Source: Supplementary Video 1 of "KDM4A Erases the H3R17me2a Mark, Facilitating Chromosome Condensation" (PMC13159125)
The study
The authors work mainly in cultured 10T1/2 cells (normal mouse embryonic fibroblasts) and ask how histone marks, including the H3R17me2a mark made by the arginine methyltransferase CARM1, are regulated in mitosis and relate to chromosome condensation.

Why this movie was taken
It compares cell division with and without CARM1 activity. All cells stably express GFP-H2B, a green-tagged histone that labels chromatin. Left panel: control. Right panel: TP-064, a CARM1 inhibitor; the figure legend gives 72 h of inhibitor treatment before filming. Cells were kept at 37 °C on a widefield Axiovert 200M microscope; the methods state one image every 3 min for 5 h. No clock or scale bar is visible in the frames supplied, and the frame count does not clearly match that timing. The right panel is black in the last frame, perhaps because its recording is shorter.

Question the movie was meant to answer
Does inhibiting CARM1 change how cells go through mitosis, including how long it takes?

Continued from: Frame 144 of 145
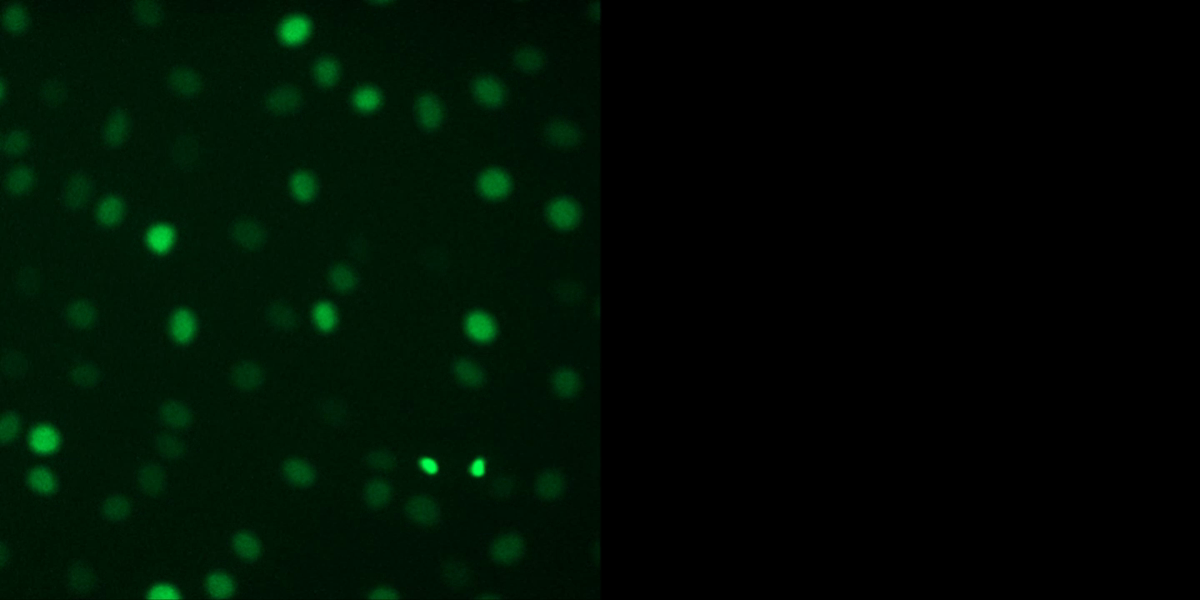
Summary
GFP-H2B follows chromatin as each cell packs its chromosomes, aligns them and shares them between daughters. One cell per population divides while its neighbours stay in interphase. Chromatin coarsens by about frame 13, and both nuclei lose their outline at the same acquired image, near frame 19, implying envelope breakdown. The CARM1-inhibited cell gathers a compact mass, then a plate-like bar at frame 44, and its sisters have separated by frame 55. The control keeps a ragged cluster with projecting arms, tightens it by frames 67–74, and separates by frame 79, with a thin strand joining the sets that parts by frame 86. In other cells, the spindle checkpoint holds APC/C–Cdc20 back until kinetochores attach, which probably sets this wait; neither is labelled here. Both pairs then move apart. The inhibited daughters' chromatin spreads and dims from about frames 97–103 until its clip ends at frame 121; the control's swells only slightly by frame 144. Each acquired image is repeated about six times, so at 3 min each, breakdown to anaphase took 18 min with TP-064 and 30 min in control.

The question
The movie answers partly. Inhibiting CARM1 did not prevent condensation, alignment or segregation in the cell filmed, and that cell went from apparent envelope breakdown to anaphase (frame 55) in six acquired images, against ten in the control (frame 79). Frame 71 shows the contrast best: separated sisters under TP-064, an unseparated mass in the control. This suggests faster prometaphase–metaphase when CARM1 is inhibited. It cannot establish it: there is one cell per condition, normal timing varies, the minutes rest on the stated interval, and the cells may have been selected and aligned. Other work points both ways. A 2025 study using GFP-H2B 10T1/2 cells reported shorter mitosis after CARM1 depletion or inhibition, mainly through faster entry, with no speed-up after release from prometaphase arrest [PMC11937338]. CARM1 knockdown in breast cancer cells instead slowed exit from G2/M after such release [PMC11884010].

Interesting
The extra time in the control falls while chromosomes are still gathering. Relative to each starting nucleus, chromatin area shrinks almost in step (to roughly 60–65% by frame 37 in both), so the cells differ in how chromosomes are arranged more than in visible compaction. Faster attachment or alignment is possible. Confidence is low, because focus and viewing angle differ. Confocal imaging of chromosome volume, kinetochores and Mad2 in many cells, with CARM1 knockout and catalytic-dead rescue, would test it.

Ten images after anaphase onset, the inhibited daughters' chromatin covers about half again its smallest area and has dimmed, while the control's has grown by about 30% and is still at the top of the brightness range. Decondensation may be faster under TP-064. Neighbouring nuclei keep their sharpness in the inhibited field, which argues against field-wide defocus. Confidence is moderate for the change and low for a drug effect, since the control is brighter and its signal clips. Unclipped z-stacks with lamin or nuclear-import reporters would tell.

The inhibited daughters end farther apart, by about a third at the same interval after anaphase, if both panels share a scale. The control led until about 21 min and then levelled off. Faster respreading, a longer spindle or migration of one daughter are possible; confidence is low. Membrane and tubulin markers would separate these.

